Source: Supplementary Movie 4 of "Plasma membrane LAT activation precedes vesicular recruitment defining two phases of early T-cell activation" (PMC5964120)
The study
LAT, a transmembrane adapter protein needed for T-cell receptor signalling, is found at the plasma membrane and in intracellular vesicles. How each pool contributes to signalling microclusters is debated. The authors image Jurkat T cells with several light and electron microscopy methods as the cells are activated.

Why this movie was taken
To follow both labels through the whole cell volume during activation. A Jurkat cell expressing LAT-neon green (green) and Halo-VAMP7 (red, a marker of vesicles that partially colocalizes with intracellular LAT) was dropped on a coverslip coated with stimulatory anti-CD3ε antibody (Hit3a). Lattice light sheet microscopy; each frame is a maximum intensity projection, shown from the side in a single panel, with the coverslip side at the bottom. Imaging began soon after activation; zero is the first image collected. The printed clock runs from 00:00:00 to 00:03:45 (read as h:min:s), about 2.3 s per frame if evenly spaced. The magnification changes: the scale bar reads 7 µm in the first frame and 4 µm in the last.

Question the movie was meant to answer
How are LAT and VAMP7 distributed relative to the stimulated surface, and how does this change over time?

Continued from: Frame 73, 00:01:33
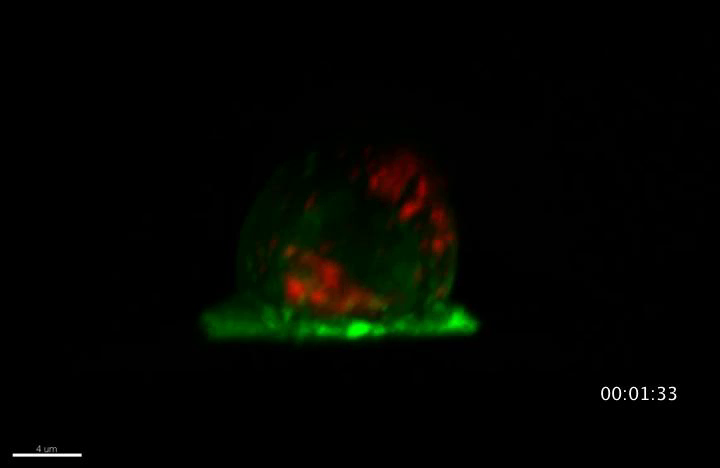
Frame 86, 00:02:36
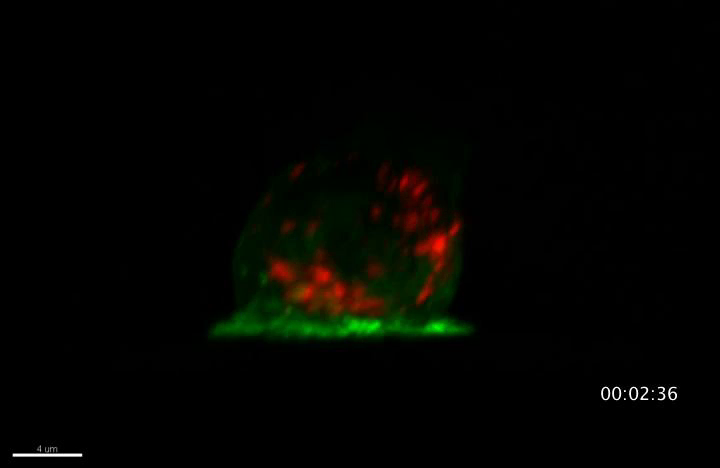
The T cell now holds its lower VAMP7 group beside the stimulated face, so the rapid descent has largely ended and local rearrangement follows. The group stays roughly 1–4 µm above the contact but breaks into distinct puncta, as expected if vesicles move individually around a docked centrosome, still a guess. The high group also shifts downward: its brightest vesicles go from about 7–9 to 5 µm up, and puncta string down the side cortex to within about 2 µm of the contact. This group follows more slowly, probably around the nucleus.

Low on that side, puncta about 3 µm up carry both signals on and off from about 103 to 122 s. At 127 s LAT then flares there for a single frame, 1.5–2 µm up and brighter than the VAMP7 beside it, and is gone by 132 s. A brief membrane ruffle is as likely as a shared carrier. On the outer flank of the lower group, a small LAT punctum with almost no VAMP7 recurs about 2.5–3 µm up from about 122 s, so some LAT off the contact is separate from VAMP7, in other vesicles or in side membrane.

LAT stays in the contact as the margin flattens and draws in by about 1 µm. The dominant focus dims into several patches, weakening my consolidation idea; bleaching may contribute. No LAT gain beneath the arrived VAMP7 is evident, so delivery remains unproven.

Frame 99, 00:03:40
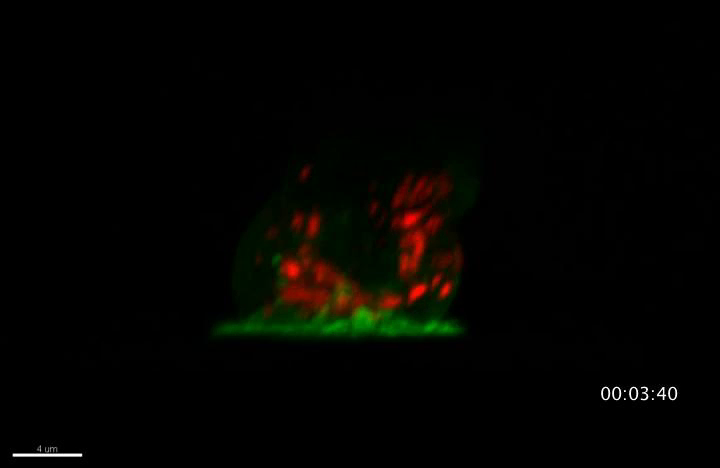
The T cell keeps its polarized layout, with the lower VAMP7 group docked about 1–4 µm above the stimulated face, as expected if its microtubule anchor, probably the centrosome, has settled. Local traffic continues: puncta spread along the base beyond the dark, probably nuclear zone, nearly bridging to vesicles low on the opposite side, about 2 µm up. The high group reshapes repeatedly. Its brightest vesicles dip to about 4 µm near 191 s, yet by 220 s they lie near 6 µm, with others at 8 µm, so only some of its vesicles get near the contact. Above it the dome pushes out a faintly LAT-outlined bulge reaching about 12 µm from the contact, nearly free of VAMP7, probably a bleb or ruffle.

From about 191 s, a central LAT focus stands up to about 0.5 µm above the rest of the contact band. Beside it, a thin LAT arch rises from the contact membrane at about 205 s and reaches 2–2.5 µm by 220 s, passing through the lower VAMP7 group and giving a mixed signal. Its visible link to the contact favours a membrane fold or tubule over incoming vesicles, though VAMP7 may touch it. Contact LAT keeps falling, by about a fifth since 156 s, at least partly from bleaching, so no delivery is shown.

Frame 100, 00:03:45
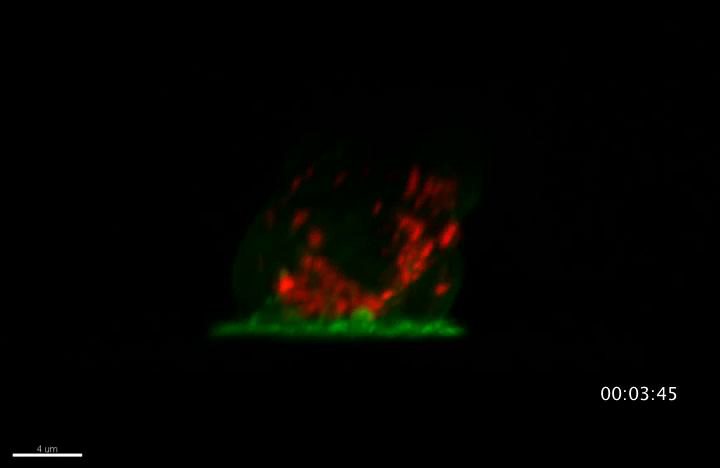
The T cell ends the movie with its VAMP7 vesicles wrapped in a U around the dark, probably nuclear zone, its base over the stimulated face. Over these 5 s, vesicles of the high group and the lower group come almost into line, leaving a thin, tapering bridge about 2 µm above the contact. Other vesicles remain 8 µm up. A bright punctum on the outer flank of the lower group appears about 1 µm lower, which, if it is the same vesicle, is a speed fitting motor-driven transport on microtubules.

The LAT arch that had mixed with the lower group has mostly gone within one frame, as expected if a fold or tubule of the contact membrane collapsed or moved away. The central LAT focus persists, with VAMP7 overlapping its top about 1 µm above the contact.

Overall, LAT was at the stimulated membrane from the first image, before most VAMP7 approached. This fits early signalling from surface LAT, with vesicles arriving later. Fusion or LAT delivery is never shown.

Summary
T-cell receptors crosslinked by anti-CD3ε drive actin-based spreading and, from other work, LAT phosphorylation. LAT can reach signalling sites within the plasma membrane or arrive on vesicles. At time zero this Jurkat cell has already spread, and LAT is brightest in a contact layer about 1 µm thick. Turning the still cell through a full circle separates most apparent LAT–VAMP7 overlap: VAMP7 occupies two groups on opposite sides of the body, centred about 5.5 and 7.5 µm above the contact, with one punctum just over 1 µm above it. Dim LAT near the broader group and one small dual-labelled dome spot leave an intracellular pool likely. In the paper's unstimulated cell, VAMP7 also forms two groups, and LAT fills the outline of only one.

Heights change little by 29 s. Between about 40 and 63 s the broader group's centre drops from about 5 to 2.5 µm, probably carried with the centrosome by dynein. It stays low through 225 s while the other group reshapes and only partly descends. By 225 s, VAMP7 forms a U around a dark zone, probably the nucleus, with its base about 1 µm above the contact. LAT stays at the contact throughout.

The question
The movie answers the question clearly for overall distribution and only partly for function. LAT is concentrated at the stimulated surface from the first image, when nearly all VAMP7 is higher in the cell; the first side view and the later one at clock zero show this best. VAMP7 then polarizes toward the contact: the bright VAMP7 signal within 4 µm of it rises from about 10% at 39 s to 50% at 59 s and 65–70% from 88 s on, although many vesicles remain high. Surface LAT therefore precedes the main VAMP7 approach, fitting early signalling from surface LAT. How much each pool contributes is disputed in other work (PMC7916135). Contact LAT rises only about a tenth by 93 s, while folds flatten, then falls to the end, partly by bleaching, so VAMP7 arrival brings no visible LAT gain. Imaging began after contact, so earlier delivery is not excluded. Fusion, LAT transfer and LAT phosphorylation are not shown, and this is one cell.

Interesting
1. One VAMP7 group descends quickly while the other lags, and the first is the one with LAT near it. They may differ in attachment to the centrosome or in identity, such as pericentrosomal versus late endosomal vesicles. I am confident of the asymmetry, but not its cause. Label centrosome, Rab7 and Golgi, and inhibit dynein.

2. At time zero, LAT forms elongated streaks converging near the contact's centre, with ridges in the skirt. They could be actin-supported folds, which concentrate membrane and mimic signalling clusters. I am moderately sure that some are folds. Image a neutral membrane dye, F-actin and phospho-LAT together, then inhibit Arp2/3.

3. A central LAT focus stands slightly above the contact from about 191 s, a LAT arch rises beside it to 2–2.5 µm between 205 and 220 s, and VAMP7 overlaps the focus at 225 s. They could be folds, vesicle docking sites or internalizing LAT. I am sure that both are there, but unsure what they are. Examine unprojected volumes, use pH-sensitive VAMP7 to detect fusion, and photoactivate surface LAT to detect internalization.

